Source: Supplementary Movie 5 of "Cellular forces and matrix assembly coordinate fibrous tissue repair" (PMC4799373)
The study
The authors embed NIH-3T3 mouse fibroblasts in type I collagen to make small 3D tissues suspended between flexible cantilevers, cut a full-thickness hole in the centre with a microsurgical knife, and film how cells and matrix respond.

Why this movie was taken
To follow the original collagen matrix and the cells together after wounding. Green is most likely the fluorescently tagged collagen mixed in before the tissue formed (the dye described is Alexa 568, so the green would be a display colour); blue is most likely nuclei (Hoechst). No drug treatment is stated. The dark oval in the centre of the first frame is the cut gap. One panel, one frame every 30 min, printed clock 0.0 to 24.0 h, scale bar 100 µm.

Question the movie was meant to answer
What happens to the existing collagen and to the cells, around and inside the gap, over 24 h?

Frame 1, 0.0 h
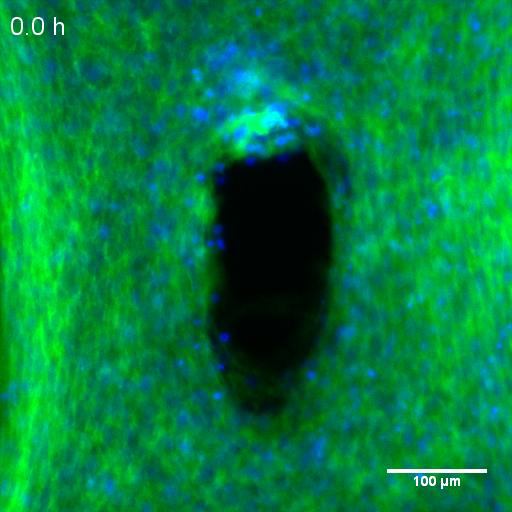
The system is a small connective-tissue equivalent: NIH-3T3 fibroblasts living in a type I collagen network that they have compacted themselves. In such gels, fibroblasts grip fibrils through integrins and pull with actomyosin; because the cantilevers resist, the tissue carries standing tension, which aligns fibres and cells along the lines of stress. Here the labelled collagen, most likely the original matrix, runs in dense parallel bundles along the tissue's lateral margins and is finer and less ordered in between, while nuclei are scattered throughout.

The knife has just removed both cells and matrix, leaving a gap about 115 by 260 µm that is mostly empty. Some weakly labelled collagen remains: a thin veil at one end and a single faint strand crossing the gap just ahead of it. The gap's long axis parallels the marginal bundles, probably the main tension axis, so recoil of the cut fibres may have helped stretch it open. Collagen and nuclei are crowded at the opposite end, probably tissue pushed or folded there by the blade, since cells would hardly have had time to gather. Elsewhere nuclei sit along a thin collagen rim, with no sign yet of cells entering.

With so little scaffold to crawl on, closure could come from fibroblasts dragging old collagen inward, from cells bridging the edge and laying down new matrix, or both. Tracking labelled collagen against nuclei can help separate these.

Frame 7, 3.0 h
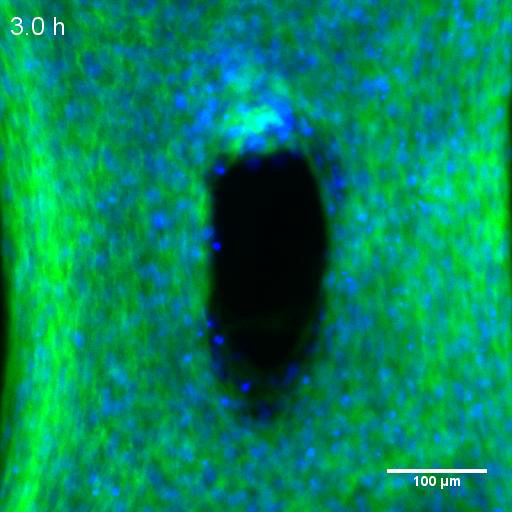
The fibroblasts are still pulling on their matrix, but this has not begun to close the wound. The collagen bundles at both lateral margins shift toward the midline by roughly 10 µm, gradually, and the tissue's outer edges come into view as a shallow waist beside the gap. The gap keeps nearly the same width and outline, so the flanking strips are narrowing. Probably actomyosin traction compacts these strips, which now carry the load that the cut tissue shared; passive settling after the cut could contribute.

At the rim, nuclei change places while the collagen edge barely moves, so some cells are probably crawling over the cut surface. More nuclei now lie along the edge and in the thin, collagen-poor tissue at the end opposite the crowded clump, although increased Hoechst staining or a focus change could exaggerate this. The faint strand crossing the gap is the exception among the old collagen: all along its visible span it shifts about 15-20 µm toward the collagen-poor end. Cells attached there may be reeling it in, but their bodies are unlabelled and slackening is possible. No nucleus has crossed into the open centre, and the dense collagen has not been drawn in, so neither closure route is yet favoured.

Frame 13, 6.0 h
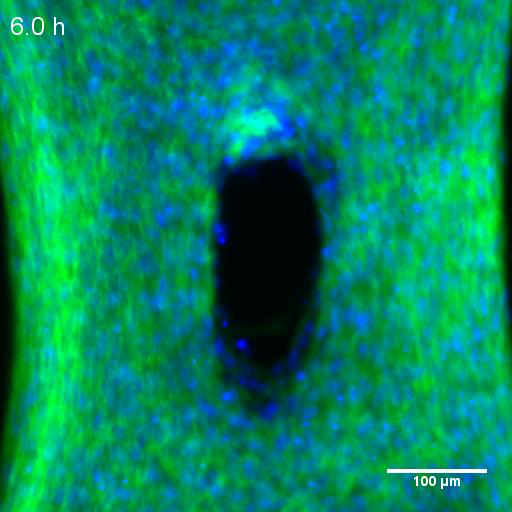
The wound has begun to narrow, and the old matrix is moving with its cells. Both long rims advance gradually, taking the gap from about 118 to 104 µm wide while its length shortens only slightly. The tissue's outer margins move inward by a similar amount, deepening the waist, so the flanking strips now shift toward the midline with little change in width. Fibroblast actomyosin traction, transmitted through the connected collagen network, would explain this slow, tissue-wide movement; viscoelastic settling of the cut gel could still contribute.

Cells also begin to extend past the dense collagen. Along one long rim, a few nuclei sit just inside the gap, and others line the collagen-poor end opposite the clump, where one lies slightly farther in. These are probably fibroblasts crawling along the rim or on thin, weakly labelled matrix. The centre remains empty, and the clump stays in place. Matrix displacement therefore accounts for most of the early narrowing, with cell-led bridging only a possible start at the edge.

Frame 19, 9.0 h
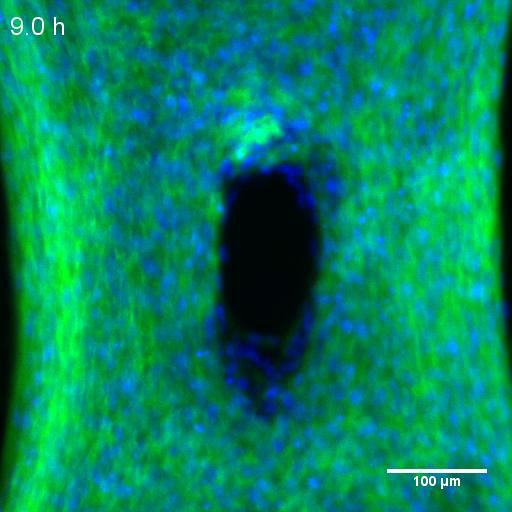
Fibroblasts are now leading closure at one end of the wound, while contraction of the old matrix continues elsewhere. At the collagen-poor end, nuclei steadily fill a zone roughly 80 µm deep that holds little labelled collagen, ending in an inward-curved front. The open gap shortens from about 205 to 165 µm, although the dense collagen border there barely moves, so cells account for most of the gain at this end. The faint strand shifts another 10 µm or so toward these cells, making about 35 µm since the cut, until the front reaches it and nuclei lie against it. The cells are probably reeling in this last fibre as they advance, and can then use it as a foothold. The curve suggests a sheet under tension; the cells may be assembling new, unlabelled matrix, which this movie cannot show.

Nuclei also line the rim beside the clump, just inside the old collagen. The clump itself now shifts about 10 µm into the gap, and the gap narrows to about 95 µm as the flanks creep inward, consistent with continued traction. Both closure routes now appear active, with cell-led filling the larger.

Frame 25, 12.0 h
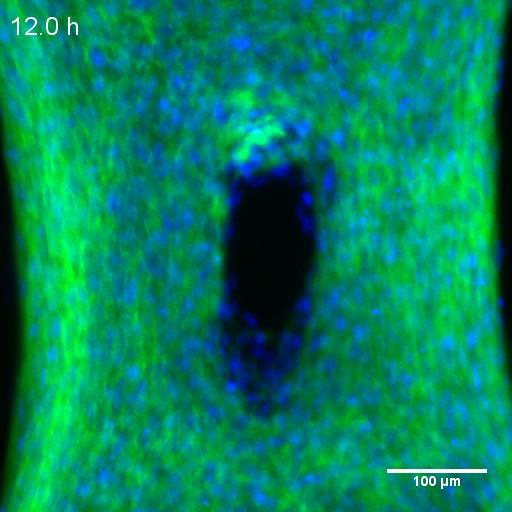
Closure continues a little more slowly, with fibroblasts filling in the tissue they have already bridged as well as extending it. At the collagen-poor end, nuclei spread through patches that were still dark behind the front and bunch up at its two corners, so the opening tapers there. The front advances unevenly, by about 5-15 µm along its width, and the gap shortens from about 165 to 150 µm. The faint strand, now among the leading cells, stops moving toward that end and even shifts back a few micrometres toward the open centre, as if the cells around it now hold it from both sides. Beyond it they may have to build their own support, and unlabelled new matrix is a plausible but unseen candidate. The zone still holds little old collagen, so it was not filled by dragging that matrix in.

At the clump end, nuclei now stand about 15 µm ahead of the old collagen, twice as far as at 9 h, so a second front is starting. Traction on the old matrix persists: the lateral margins creep inward, the clump edges a few micrometres gapward, and width falls to about 87 µm. A row of nuclei just inside one collagen rim near the clump suggests that cells are starting to line this flank too.

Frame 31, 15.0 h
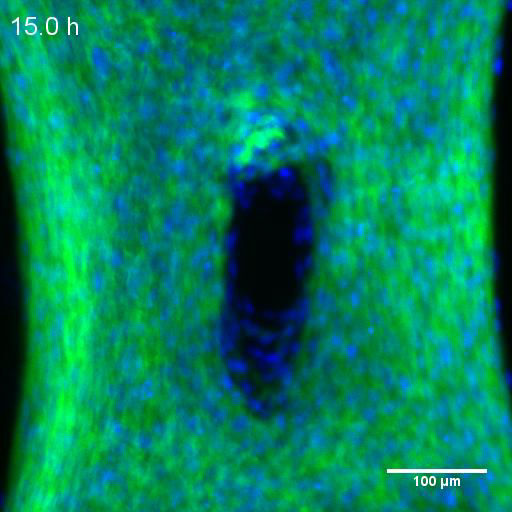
Fibroblasts now drive closure from all sides, outpacing old collagen that still creeps inward. A collar of nuclei lines both flanks and the clump end, about 10 µm deep along the sides, shrinking the cell-free opening from roughly 87 to 63 µm wide. The old collagen borders beside it close by only about 5 µm, to about 82 µm apart, and the lateral margins shift inward about as much. Traction on the original matrix therefore explains only about a fifth of the narrowing.

At the collagen-poor end, the front advances again, by about 15-20 µm, past the old strand, and the opening shortens to about 120 µm. Nuclei behind it become arranged in curved rows parallel to the front. These cells are probably stretched from flank to flank along a tensed edge, perhaps with actin cables or new unlabelled fibrils that cannot be seen here. At the clump end, cells keep moving ahead of the old collagen throughout the interval, their lead growing from about 16 to 24 µm. Faint haze between nuclei may be cells out of focus.

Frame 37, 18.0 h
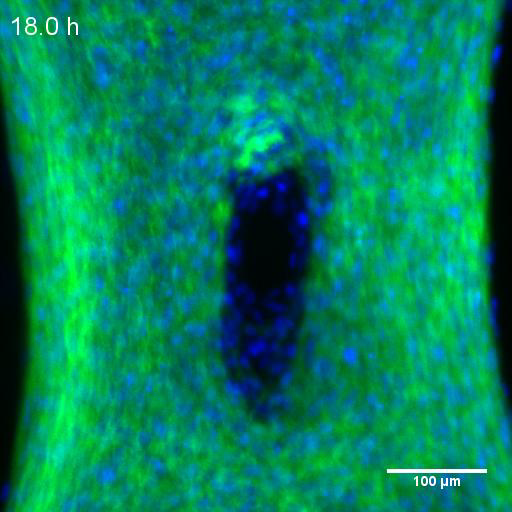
Fibroblasts keep closing the wound over slowly creeping old collagen, now mainly from the two ends. The cell-free opening shrinks from about 120 by 63 to 77 by 50 µm, roughly halving its area, while the labelled collagen borders come only 3-4 µm closer, to about 79 µm apart, and the lateral margins and clump shift only a few micrometres. The front at the collagen-poor end advances about 20 µm, and cells at the clump end, now a substantial second front, advance nearly as far. The flanking collars thicken less. The ends probably gain faster because their tighter curvature lets cells bridge between neighbouring walls and pull the edge inward; fibroblasts filling scaffold pores also seem to favour highly curved sites [PMC3764044].

Behind the collagen-poor front, nuclei fill remaining dark patches, and the curved rows seen at 15 h give way to a more even scatter, so that alignment was transient. Migration probably supplies these cells; division could contribute but cannot be resolved. Their support remains unseen, probably new unlabelled matrix or cell-cell contacts.

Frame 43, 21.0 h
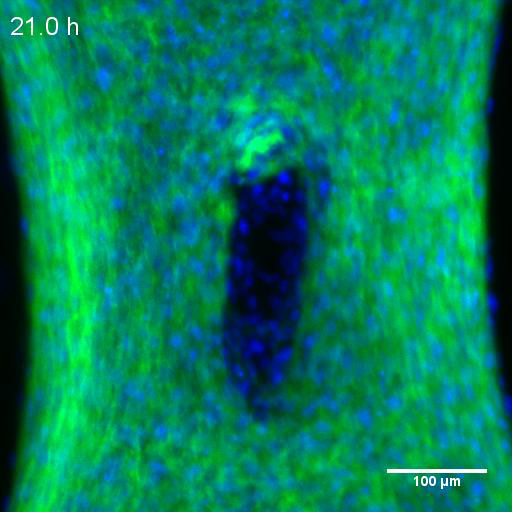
Fibroblasts are close to sealing the wound, and the flanks now contribute as well as the ends. The cell-free opening shrinks gradually from about 77 by 50 to 45 by 30 µm, losing roughly 70% of its area. Cells at the collagen-poor end advance about 20 µm behind a curved row of nuclei, those at the clump end about 15 µm, and both side collars thicken to roughly 20-25 µm. As the hole shrinks, each advancing cell has less open distance to span, which probably helps the flanks catch up; pore filling by fibroblasts is modelled as speeding up toward the end for a similar reason [PMC3764044].

The labelled collagen borders beside the opening come about 5 µm closer together, and the tissue's outer margins approach each other by about 4-5 µm over the same time. The flanks are therefore moving inward as whole strips, as they have since about 3 h, so nothing here singles out a local pull by the new cellular bridge, although such a pull could add to the general traction. The filled region remains almost free of original collagen, so the wound is being bridged by cells, probably with unlabelled new matrix, and not by the old network being drawn across.

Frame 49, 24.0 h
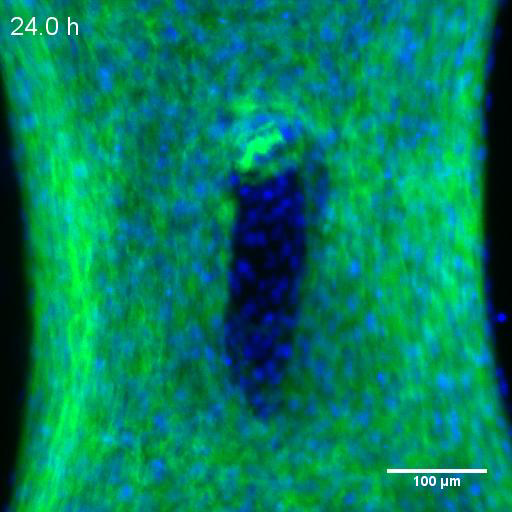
Fibroblasts have now populated the whole wound, and the last cell-free opening, about 45 by 30 µm at 21 h, is gone. Nuclei move in from both ends and both flanks, leaving only a narrow slit by about 22.5-23 h. By 24 h no dark space is clearly wider than those in the earlier-filled zone, though the last-filled part is still somewhat sparser in nuclei. Cell bodies are unlabelled, so a small remaining hole cannot be excluded. Near the clump, several nuclei lie crosswise or obliquely, suggesting cells stretched between the flanks.

The old collagen creeps inward only about 4 µm more, so its gap persists, about 70 µm wide and 225 µm long. Over 24 h, traction on the old matrix narrowed the wound by nearly 40%, about three-fifths of that in the first 12 h; cells bridged the rest. Filling the gap is not the same as restoring the tissue: the cells probably rest on their own new, unlabelled matrix, but this movie cannot show its composition, alignment or strength.

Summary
Fibroblasts and the collagen they grip form one tensed tissue, so a cut provokes both matrix movement and cell movement. From 0 to 3 h the cells drew the lateral margins inward while the gap held its shape. From 3 to 12 h the old collagen borders crept together, from about 118 to 87 µm, as the waist deepened, probably through actomyosin traction with some viscoelastic settling; this continued more slowly to 24 h. From about 6 to 9 h fibroblasts occupied the collagen-poor end, forming an inward-curved front that suggests tension. By 15 h cells lined the whole opening and outpaced the old collagen. The cell-free opening shrank from about 120 by 63 µm at 15 h to 45 by 30 µm at 21 h, and nuclei filled it by 24 h. Contraction thus narrowed the wound, and cells bridged the remainder, probably on unlabelled new matrix or through cell-cell contacts. Cell supply could include division as well as migration, but division is probably not essential: both companion time-lapses of similar gaps close, and by the captions one was made with aphidicolin, which blocks proliferation.

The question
The original collagen is pulled inward but does not refill the gap: its borders narrow by nearly 40%, about three-fifths of that by 12 h, and a void about 70 by 225 µm remains at 24 h. Fibroblasts first gather on the rim, then advance from the collagen-poor end, later from all sides, and populate the void. The movie answers this clearly for old collagen and nuclei; compare 0, 6, 12, 18 and 24 h, especially 18 and 24 h. It answers only partly how closure works, because cell bodies, forces and newly made matrix are unlabelled. The companion fibronectin movie shows fine fibrils reaching into the curved end of a gap near entering nuclei, which makes a fibronectin support plausible here, though that label could also mark rearranged older fibronectin. The reading also assumes the channel assignments are right.

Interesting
1. Closure starts at the collagen-poor end, near a faint strand crossing the gap. The strand itself travels about 35 µm toward that end over 9 h, stops when the nuclear front reaches it, then shifts back slightly. Cells may reel in a residual fibre and then use it as a foothold, although local curvature could matter equally. The movement is clear; the cause is a guess in a single tissue. Cut or add strands across otherwise matched wounds, with cell bodies labelled.

2. From about 12 h, nuclei sit just outside the labelled collagen along one lateral margin, away from the wound, and become more numerous; a few appear at the other margin late. Fibroblasts may coat every free surface, so wound filling could reuse a general surface behaviour. In other collagen microtissues, fibroblasts gather in a surface layer around a collagen core, and this requires full-length fibronectin [PMC5001707]. Their position is fairly certain, though the inward-moving collagen may simply have exposed them. Film uncut tissues and stain for fibronectin.

3. Nuclei form curved rows behind the front at about 13.5-15.5 h, then scatter more evenly by 18 h. Tension at the edge may align cells temporarily, then relax or redistribute as the front passes. Confidence is low to moderate: cell shapes are unseen and net crosswise orientation of the nuclei is measurable only near 15 h. Image actin and phosphorylated myosin, and laser-cut the edge to measure recoil.

